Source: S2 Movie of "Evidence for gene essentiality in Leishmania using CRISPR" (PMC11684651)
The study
The authors use a CRISPR method in which Cas9 and the guide RNA are stably expressed from a plasmid to target 22 genes of the parasite Leishmania, and examine the cell lines they obtain for growth, shape and motility.

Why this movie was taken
It belongs to a set of five movies of Leishmania mexicana promastigotes (the flagellated form, grown in culture medium), one of wild type and four of mutant lines, taken to compare how the cells move. The cells here are a mutant line in which all copies of LmxM.16.1550 (named Component of motile flagella 6, CMF6) were disrupted by inserting a drug-resistance cassette. The movies were recorded on an inverted light microscope with a digital camera. Single panel, greyscale-looking transmitted light, no fluorescent marker described; no clock or scale bar is visible in the frames supplied, and frame interval and pixel size are not stated. The file has 600 frames.

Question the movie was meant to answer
How do promastigotes lacking CMF6 move in culture, if they move, and do all cells in the field behave alike?

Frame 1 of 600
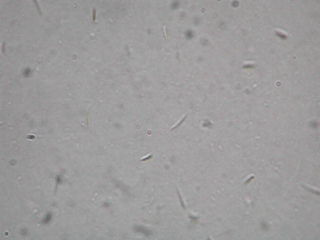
These are *Leishmania mexicana* promastigotes suspended in medium, each a slender cell whose shape is held by a corset of microtubules under the membrane. In normal promastigotes, one flagellum emerges from a pocket at the anterior end. Its dynein motors slide the 9+2 axonemal microtubules against each other, and a paraflagellar rod runs alongside. Known work shows that waves travelling from tip to base pull the cell forward, flagellum first, while base-to-tip beats turn it. In the insect, this swimming helps the parasite migrate through the sand fly gut.

Here every copy of CMF6 has been disrupted. As its name suggests, CMF6 belongs to a set of proteins associated with motile flagella, so its loss might weaken, distort or stop the beat, or prevent a full-length flagellum from being built. The movie tests which cells still propel themselves and which merely drift.

At the start, the mutants are sparse and mostly single, pointing in many directions and lying at different depths, several well out of focus. Many keep the elongated promastigote body, whereas others look short or rounded, perhaps because they are tilted. Flagella are not reliably resolved at this contrast, so their absence cannot be inferred, and one still frame cannot reveal swimming.

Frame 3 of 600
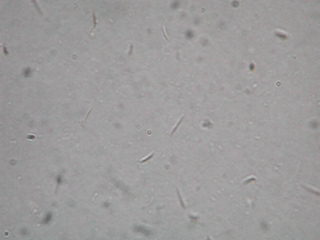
Some mutants turn and tilt almost on the spot, with little net travel. One cell at upper right swings from lying lengthwise to a compact, nearly end-on profile, while the central cell pivots to a steeper angle. Nearby cells also change tilt, and a faint one at upper left comes into focus. Other promastigotes hardly turn, so a shared flow or stage shift cannot explain this.

These cells are probably turning themselves with some remaining flagellar bending that is too weak or badly coordinated to pull them forward. Passive rotation would be slow for cells this long, but without a frame interval it cannot be excluded. A thin, angled extension now shows below one upper-left cell, possibly a flagellum, though no travelling wave is resolved.

The reorienting cell supports the earlier suggestion that some short profiles are tilted, slender bodies. The still cells may be paralysed, resting or stuck; this interval is too brief to tell.

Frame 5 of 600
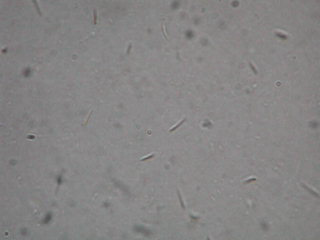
The mutants keep turning without going anywhere, so whatever torque acts on them is not becoming forward propulsion. The upper-right cell opens from its nearly end-on profile through a short oblique one to a full-length rod, confirming that it is a slender promastigote tumbling in depth. The central cell swings progressively to a shallower angle around its middle, opposite to its earlier turn, and its midpoint hardly shifts. The cell at the right edge also swings, while its neighbours and the particles stay put.

Rotation in different directions, limited to certain cells, favours torque generated by each cell, probably through a weak or asymmetric flagellar beat. Passive tumbling remains possible without a time scale. Beneath the upper-left cell, the thin extension now trails farther down and sideways from a straighter body. This could be a flagellum changing its bend, but the connection is faint and no travelling wave is seen.

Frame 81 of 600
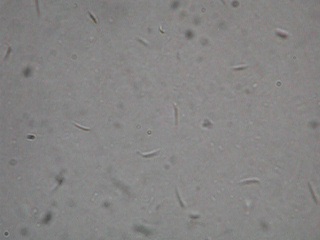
The mutants keep turning in place over many more frames, so CMF6 loss seems to leave some with rotation but no effective swimming. The central cell turns clockwise again and again, nearly two full turns in all, while its midpoint wanders less than a body length, and the upper-right cell shifts less than one body length while pitching end-on and back. The upper-left cell also turns clockwise, by almost a full turn. Such one-way turning favours a lopsided active beat. The cell just below centre instead swings steeper and then back, which a feeble beat or Brownian rotation could explain.

At least some mutants probably do build a flagellum: a thin, curved extension briefly shows at one end of the central cell, and the cell below it now carries a hooked one. That would point to defective beating rather than a missing flagellum, although no travelling wave is resolved.

Cells differ: the lower-central rod barely reorients and the right-edge rod turns only slowly. They may be paralysed, dead or slowed by the glass. The compact dark object at left is dirt on the optics, since it sits in the same place in the wild-type movie, and says nothing about the parasites.

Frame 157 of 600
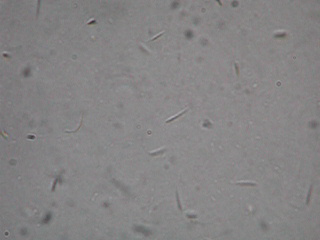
The mutants still turn without making headway, and the gap between rotators and near-static cells has widened. The upper-left cell sweeps clockwise through about half a turn, then foreshortens, which fits a persistent lopsided beat better than random Brownian reversals. The central cell keeps turning clockwise, by about three-quarters of a turn, yet ends near where it began. By contrast, the right-edge cell only eases from one lean to the other and the lower-central rod barely changes. Freely suspended cells of similar length should rotate passively at similar rates, so this spread suggests active torque in some, although drag from the glass could slow others.

Flagella are clearer: the upper-left cell briefly trails a thin, curved filament, and a wavy one appears beside the top-centre cell. The left-of-centre cell ends strongly curved, perhaps with its flagellum held in a bend. This strengthens the case that CMF6 loss leaves some flagella assembled but ineffective, probably through poorly coordinated axonemal sliding. No wave can be followed along a flagellum, so how the beat fails remains a guess.

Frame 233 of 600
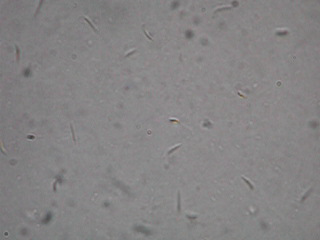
The mutants still spend most of their motion on turning, but a few now shift position. The cell just below centre creeps almost one body length, mostly in one direction and roughly along its long axis. The upper-right cell moves well over one body length toward the bottom of the field while tumbling. The fixed specks cannot rule out flow, since several are on the optics, but the two cells move in different directions, so a uniform current cannot carry both. Feeble propulsion, depth-dependent flow or diffusion could explain these shifts, which are far from sustained swimming.

The central cell turns clockwise through about two more full turns while its midpoint hardly moves. Undirected Brownian turning of that size should also have carried it several body lengths, so active torque is strongly favoured. The left-of-centre cell goes from curved to straight to compact and back to straight, so its flagellum is probably not locked in one bend as I suggested, though a fixed bend seen edge-on would also look straight. The upper top-centre cell turns clockwise by about a right angle. Central and top-centre cells each show a thin filament at one end, probably a flagellum, so assembly survives in at least some cells.

The lower-central rod stays almost unmoved, perhaps stuck or paralysed.

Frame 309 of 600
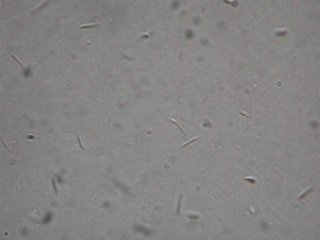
The mutants keep spending their motion on turning, and in two of them the turning is rhythmic. The central cell keeps rotating clockwise and passes nearly end-on about once every 20 frames, while its midpoint shifts less than a body length. The upper-right cell tumbles counterclockwise, about half a turn every 10 frames where single frames can be followed. A Brownian rod would neither keep one sense nor keep time, and would wander further while turning so much, so a lopsided flagellar beat is favoured even without a time scale. Opposite senses in neighbouring cells also argue against a shared flow spinning them. No wave is resolved.

The far-left cell sweeps one way through well over a right angle. The upper-left cell shows no clear sense of rotation here, so it does not turn at all times.

The cell just below centre shifts again by most of a body length, once more roughly along its usual long axis, which fits feeble directed thrust. The upper-right cell drifts another body length the other way, toward the bottom of the field, across many changes of orientation, so it is not simply swimming along its axis.

The lower-right cell slowly tips into a foreshortened profile, while the lower-central rod remains nearly still, so the cells still do not behave alike.

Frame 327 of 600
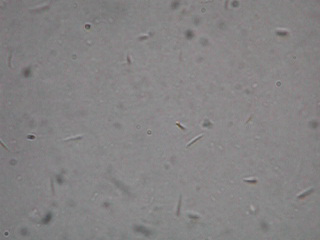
Several mutants rotate persistently, which again points to active but lopsided beating. After opening from a nearly end-on profile, the central cell continues its clockwise turning from a steep lean through shallow ones, well over a right angle, then foreshortens again, with its midpoint wandering less than a body length. The left-of-centre cell also turns clockwise, by more than half a turn. It is strongly curved partway, with its flagellum probably forming the bent end, then foreshortens and reopens as a shallow rod. A shared sense of turning could reflect the axoneme's built-in handedness, but the upper-right cell was tumbling the other way, and swimming tracks of normal *L. mexicana* show no overall handedness (PMC8238501).

The upper-left rod slowly tips end-on, perhaps passively, while the right-edge and lower-central rods barely move. No cell swims progressively, and no flagellar wave is resolved.

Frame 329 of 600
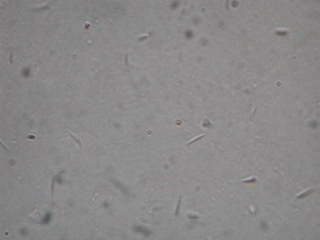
The mutants' turning is quick in some cells and almost absent in others, which again favours torque made by individual flagella. The left-of-centre cell continues clockwise by roughly 60 degrees, in two similar steps, around a nearly fixed middle. The central cell first opens into a longer profile with a hooked end, then tips almost end-on within a single step, while the similarly long cell just below it turns only slightly. The hook is probably a bent flagellum or anterior end; a curved body seen obliquely is possible.

The cell right of centre, which is the former upper-right cell after its drift, steepens counterclockwise and shifts by part of a body length, keeping the sense opposite to the central cell. The apparent sense would reverse if a cell were seen from its other side, so the two may still share one beat asymmetry.

The top-centre cell lengthens as it rotates toward upright, while the lower-central and right-edge rods barely change. Turning still yields no sustained swimming.

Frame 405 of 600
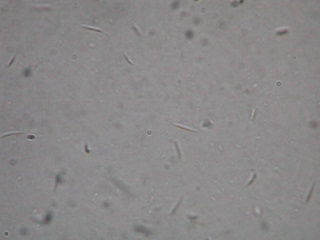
The mutants go on rotating without swimming, and one flagellum now serves as a direction marker. The upper-left cell opens from its end-on profile with a thin filament, probably its flagellum, at one end. That end swings clockwise through more than a right angle before the cell tips end-on and reopens, with its centre almost fixed. Marked rotation supports active, lopsided beating, though no wave is resolved.

The central cell and the one just below it meet, overlap and part within about a body length. The central cell's thin flagellum first reaches the near end of its neighbour, then the bodies cross for some 35 frames. They do not stay joined, so any contact was not adhesive. Afterwards the longer, sharper cell that turns quickly is probably still the central one, while its neighbour looks blurred and turns slowly, as if it had moved to another depth. The central cell is strongly curved, then almost straight, consistent with a bending body or a tilted curved cell.

The right-edge rod, which I had called nearly static, steepens gradually counterclockwise, and the lower-right cell also steepens. Slow turns like these could be Brownian. The lower-central rod changes little.

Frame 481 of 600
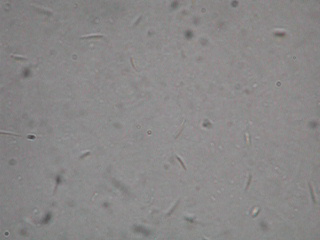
The mutants' flagella are present but still give no cell sustained, directed swimming. The top-centre cell gives the best view so far: a thin filament leaves one end of its body at a sharp angle, visible in several successive orientations as the cell turns. Because the filament lies on one side of the body and then the other, the flagellum may be reversing its bend, or a fixed bend may be seen from opposite sides. Either would probably apply off-axis force, yielding torque rather than progress.

The upper-left cell turns clockwise through well over a right angle, passes end-on and reopens with a filament again at one end, its centre moving little, so its lopsided turning persists. The central cell is quicker: it goes clockwise through more than one and a half turns while its midpoint hardly moves, then bends or foreshortens. The cell right of centre moves well over a body length toward the bottom of the field while it tumbles, so some cells do travel, though not along one heading of their own axis.

The right-edge cell drifts slowly counterclockwise, with a small reversal, and could be Brownian; the upper top-centre cell turns slowly clockwise. The lower-central rod hardly moves.

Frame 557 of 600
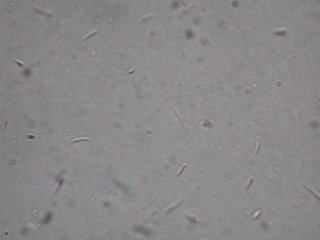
The mutants still spend their motion on rotation, with sustained torque clear in two of them. The cell right of centre tumbles counterclockwise, from one lean through upright to the other and round again, about half a turn every 10 frames where single frames can be followed, while its midpoint moves less than a body length. The central cell turns the other way, clockwise through about one and a half turns. Such persistence fits a lopsided beat better than Brownian reversals.

The top-centre cell briefly tips end-on with a long, thin filament stretched sideways, so this mutant almost certainly built a substantial flagellum, held at a sharp angle to its body. Thrust off the body axis would turn the cell, although no travelling wave is resolved.

The left-of-centre cell, earlier turning clockwise, now appears to turn counterclockwise after passing end-on and shifts most of a body length, so a cell's apparent sense can change with the side seen. The upper-left cell continues clockwise by more than half a turn. The right-edge rod and lower-central rod ease only slowly to shallower leans, perhaps passively.

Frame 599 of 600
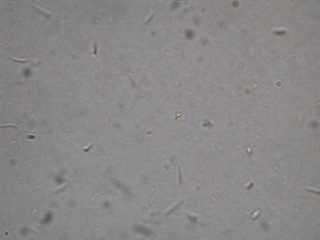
The mutants end as they began, turning far more than they travel. The upper-left cell rotates clockwise through roughly 120 degrees, then creeps a little less than one body length roughly along its axis. Its bright, hooked-looking leading end overlaps a bright suspended speck, so it cannot be read as a flagellum. The speck creeps the same way more slowly, so slow flow or sedimentation probably contributes, and residual thrust remains only possible.

The central cell is still turning clockwise, and the left-of-centre cell also reorients and tips end-on, each around a nearly fixed middle. The cell below centre instead steepens slowly counterclockwise and briefly curves at its upper end. The upper top-centre cell also turns counterclockwise, reversing its earlier clockwise drift, so Brownian rotation now fits it better. The lower-central rod stays nearly still.

Cells without CMF6 therefore do not behave alike: some rotate persistently, some drift and some hardly move, but none followed here swims sustainedly. Flagella persist in several, so faulty beating probably explains the defect, although no wave was resolved.

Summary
Normal *Leishmania mexicana* promastigotes swim flagellum first, pulled by dynein-driven waves that run from the tip of the flagellum to its base; an asymmetric base-to-tip beat rotates the cell instead (PMC7595685). In these CMF6 mutants, slender cells turned and tipped end-on throughout but travelled little. No time scale is given, so times are frame numbers.

The central cell turned clockwise almost throughout, at least eight full turns by frame 599, passing end-on about every 20 frames around frames 250–329, yet finished within a body length of its start. It crossed the cell below between about frames 335 and 370, and was probably still the faster-turning one afterwards. The upper-right cell tumbled the other way, about half a turn every 10 frames near frames 260–275 and 496–511, and drifted more than four body lengths down the field, mostly around frames 160–300 and after 440, becoming the cell right of centre. Thin filaments, probably flagella, appeared at cell ends, most clearly around frames 426–505.

The upper-left cell moved little more than one body length overall. The lower-central and right-edge rods changed lean only slowly. Weak, misdirected beating best explains the fast rotators, although no travelling wave was resolved.

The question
The movie largely answers the question. No mutant I followed swam sustainedly, but some are not simply paralysed: one-way, rhythmic turning with so little wandering does not fit Brownian rotation, in which turning and wandering go together. In the companion wild-type movie, many cells trace long curving paths, typically covering a body length in about 15–40 frames, whereas the median tracked mutant needed about 200. This comparison assumes both movies were recorded at the same rate.

The cells did not behave alike: central, upper-right and left-of-centre cells turned fast, whereas the lower-central and right-edge rods turned slowly enough to be passive. The compact object at left is dirt on the optics, because it occupies the same place in the wild-type movie. Blaming CMF6 itself still needs an add-back. In an earlier knockout library, loss of the CMF6 gene could not be confirmed (PMC6615630).

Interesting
1. Several suspended cells (upper-left, top-centre, left-of-centre, upper-right) and a bright suspended speck shifted down the field between frames 1 and 599. The speck moved about one body length, so slow flow or settling probably contributes. The upper-right cell went much further and the cell below centre first moved more than two body lengths up and sideways, roughly along its axis, so flow is not the whole story. Confidence is moderate. Tracking suspended beads at several depths would test it.

2. Rotation rates differed several-fold between similarly long cells. This could mean residual beating in only some, drag from the glass, or cell death. Confidence is high in the difference and low in its cause. A known frame rate, a viability dye and fixed cells as a passive control would separate these.

3. The top-centre cell's filament left its body at a sharp angle (around frames 426–434 and 505). A bent flagellum could create torque instead of thrust, or the mutants might be limited to the cell-turning base-to-tip beat, as reported for loss of the outer-arm docking protein dDC2 (PMC6615630). Confidence is moderate for a flagellum and low for either mechanism. High-speed phase contrast, electron microscopy of the axoneme and CMF6 add-back would test them.

